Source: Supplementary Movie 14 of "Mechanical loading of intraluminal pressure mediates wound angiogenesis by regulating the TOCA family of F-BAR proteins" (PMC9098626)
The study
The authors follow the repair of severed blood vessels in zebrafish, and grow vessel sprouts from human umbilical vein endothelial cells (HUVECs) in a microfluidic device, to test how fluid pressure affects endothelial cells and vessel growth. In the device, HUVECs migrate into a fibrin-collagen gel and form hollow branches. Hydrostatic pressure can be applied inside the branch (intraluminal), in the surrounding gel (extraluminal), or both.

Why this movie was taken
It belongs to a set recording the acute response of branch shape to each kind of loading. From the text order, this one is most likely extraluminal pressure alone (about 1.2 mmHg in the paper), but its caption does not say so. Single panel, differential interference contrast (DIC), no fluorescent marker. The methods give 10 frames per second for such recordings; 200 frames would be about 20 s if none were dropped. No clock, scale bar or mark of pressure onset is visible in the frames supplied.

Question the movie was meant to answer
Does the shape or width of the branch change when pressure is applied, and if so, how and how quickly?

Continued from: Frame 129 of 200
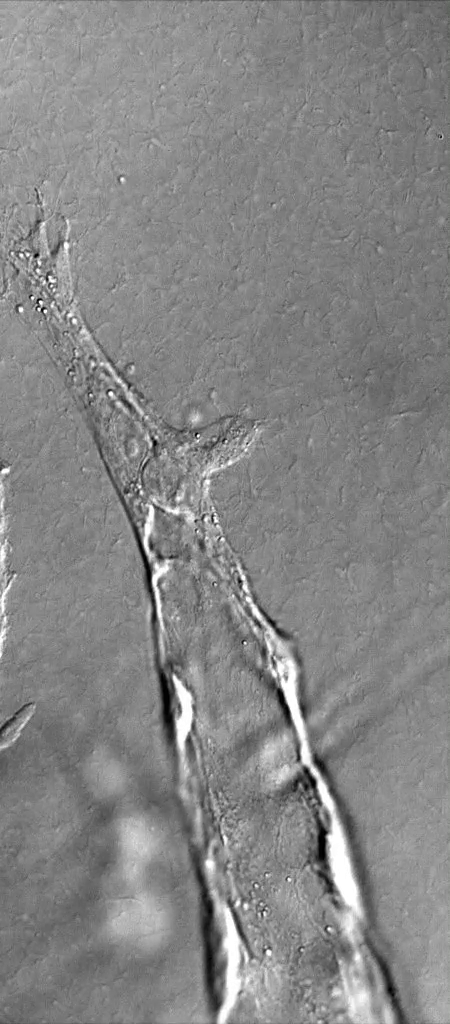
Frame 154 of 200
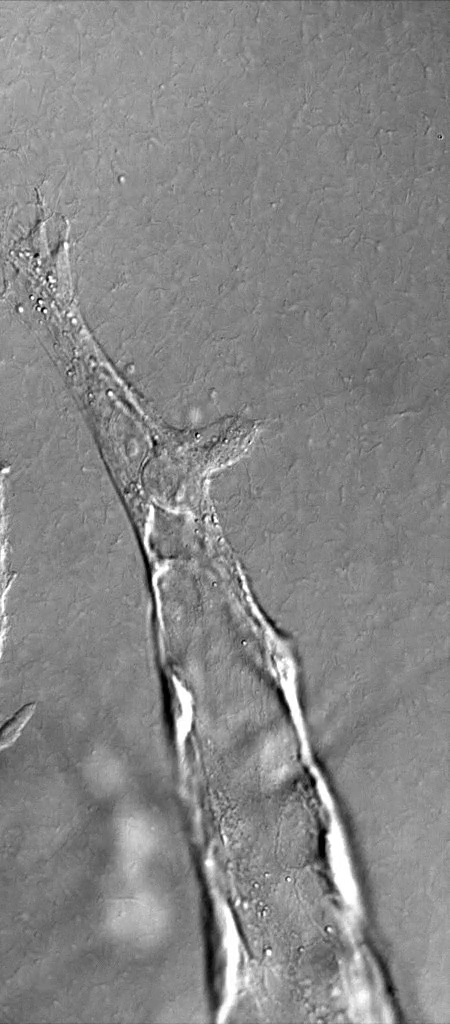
The endothelial tube stays narrowed for a nominal 2.5 s more, so the inward load and the wall's resistance remain close to balance. The side walls are within a few percent of their earlier positions, and the lumen neither reopens nor collapses. The side protrusion, leading stalk and isolated granules also hold still.

On top of this plateau, the wall and gel fluctuate slightly. The gel streaks beside the kink and the two-lobed pale area inside it soften about 0.8 s in, return, then soften again at the end, when the kink looks a little straighter. Their fading together supports coupling between wall bending and gel strain, perhaps through small pressure changes. However, the oval, probably nuclear outline in the sheet over the lumen sharpens at those moments, so small depth shifts could produce much of the effect.

HUVECs might begin tension responses within seconds, but no active recovery is visible. Any fluid equalisation is still too slow or incomplete to restore calibre.

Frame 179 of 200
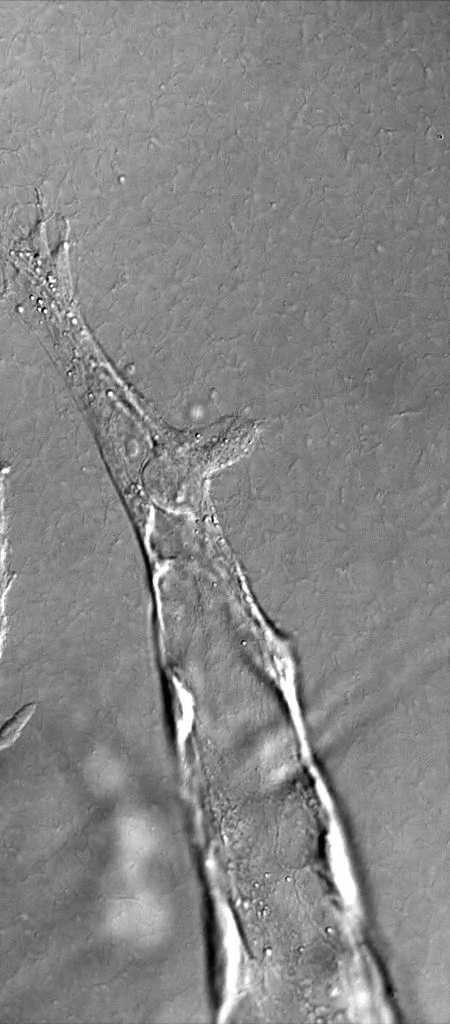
The endothelial tube goes on narrowing, but very slowly: over this nominal 2.5 s both side walls edge inward and the calibre falls by about another 1% of its unloaded value. The lumen neither reopens nor collapses. Such a creep under a sustained load probably reflects viscous yielding of the wall and gel, or fluid slowly leaving the lumen or gel, although a slow rise in the applied pressure would look the same. It argues against quick pressure equalisation or active recovery by the HUVECs, either of which should reopen the tube.

The fluctuation in the gel fold continues. Its streaks and the two-lobed pale area beside the kink deepen early, fade about 1.3 s in, then return. By the end the streaks are sharper and run farther into the matrix than at the start. Because the walls' slow movement does not follow these swings, the fold probably reflects gel strain above or below the branch more than further squeezing of the tube, so the coupling to wall bending I proposed looks weaker. The probable nucleus over the lumen becomes fainter as the streaks strengthen, so a small depth shift could explain much of this. The leading stalk moves far less than the walls.

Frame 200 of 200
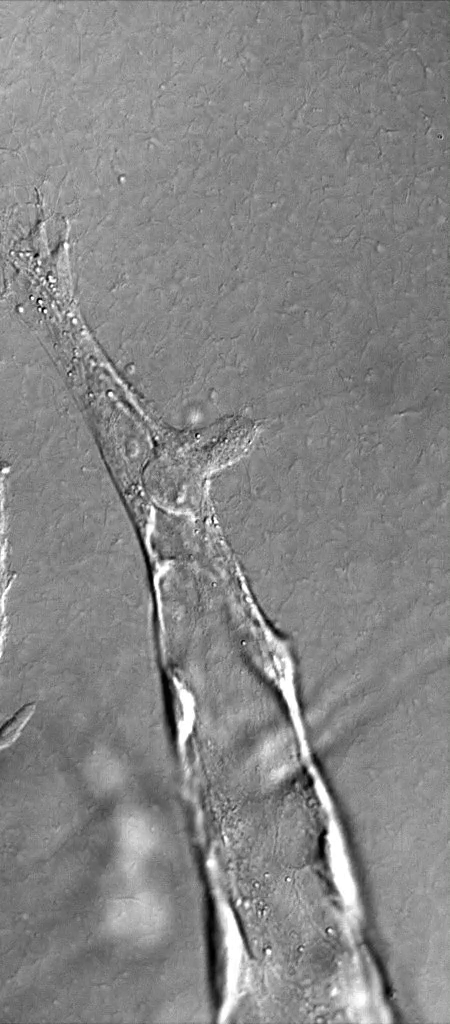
The endothelial tube keeps creeping inward through the last nominal 2.1 s, losing about another 1% of its unloaded calibre, so wall tension, gel support and lumen pressure have not yet quite balanced the load. Both side walls take part, and the kink remains. The leading stalk moves much less, with only a slight shift at its rear where it joins the lumen. The gel fold softens briefly mid-interval and returns, without any matching change in calibre.

In the sheet over the lumen, the probable nucleus and fine lines running along the branch become slightly clearer. The lines could be shallow wrinkles in slackened endothelium, or simply details brought into focus. Because the gel streaks remain strong at the end, the opposite fading of nucleus and streaks I noted earlier is not consistent, and one focus shift no longer explains both well.

Overall, the branch was jolted, returned to about its original calibre, then narrowed within about a second by 4% on average and has since crept to about 7%, or about a tenth in its middle stretch, without collapsing. That best fits sustained extraluminal pressure, though a fall in lumen pressure is not excluded. Whether HUVECs or fluid equalisation later restore calibre lies beyond this recording.

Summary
HUVECs have built a hollow branch whose thin wall adheres to the surrounding gel. Its width depends on the pressure difference across the wall, cell tension and gel support. For a nominal 9.7 s (frames 1–97) these stayed in balance and the calibre varied by no more than about 1%, although the gel streaks beside one wall faded and returned from about 3.8 s, perhaps as the device was handled. At frame 98 the branch jolted sideways and narrowed by about 4% within about 0.1 s, too fast for crawling or remodelling, so the deformation was probably passive. It then rebounded, overshot its starting calibre by 2–3%, and swung within a few percent of it until frame 117 (about 11.7 s). Depth shifts in the same frames make these small swings uncertain.

The lasting narrowing came next. Both walls moved inward from frame 117, and the calibre levelled off at about 95% by frame 127. It held there until about 15 s, then crept to about 93% at the end, or about 90% in the middle stretch, with the lumen still open. One wall accounts for roughly 70% of the movement, and the leading stalk moved little. The cells showed no clear active recovery. Gel streaks and a pale band lay beside the wall from frame 1, so loading did not create them, although their pattern differs afterward.

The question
This movie answers it partly. The branch does change shape: it narrows by about 7% on average and about a tenth in its middle stretch, and its wall folds, but it does not collapse. Frame 79 gives the baseline, frames 97–98 the first jolt, frame 108 the return to original calibre, frames 117–129 the lasting narrowing, and frames 150–200 the creep. The jolt takes about 0.1 s, the lasting narrowing about 1 s, beginning about 2 s after the jolt, and the shape is still changing slowly at the end, assuming no dropped frames. The direction fits extraluminal pressure, but a fall in lumen pressure would look similar. In Supplementary Movie 15 what appears to be the same branch begins narrower still, about 88% of the baseline here, and changes by only about 1–2.5%, so such recordings do not produce narrowing by themselves; its load is not stated. In Movie 13 another branch widens gradually, the opposite response. Pressure onset is unmarked, so the delay after loading is unknown. A single focal plane cannot show whether the lumen also flattened vertically, and focus changes make the percentages approximate.

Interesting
First, the response is lopsided. In the first jolt one wall moved inward while much of the opposite wall moved outward, so the tube was mostly shifted; later both moved in, one farther. Uneven gel support or cell adhesion could explain this, or the whole branch could have tilted. The asymmetry is fairly certain, its cause is not. Fast confocal imaging with beads in the gel would help.

Second, narrowing has a fast and a slow part. The slow creep could be viscous yielding of wall and gel, fluid leaving the lumen, or a drifting load. The wall's inner face also folds and its cell bodies gain inward ridges, clearest between frames 79 and 200; slack endothelium probably buckles between thicker cell bodies. In neutrophils, lowering membrane tension lets actin assembly spread around the cell (PMC4900667). Whether these HUVECs respond that way is a guess. A pressure gauge, lumen dye, and membrane and tension reporters, with pressure release, could test whether creep and folds reverse and signal.

Third, the leading stalk hardly deforms while the lumen behind it narrows. It may simply lack a cavity to compress, or its cells may be stiffer or better anchored. The difference is fairly clear, its cause a guess. Lumen dye, local stiffness measurements and laser cutting of the leading adhesions could separate these.

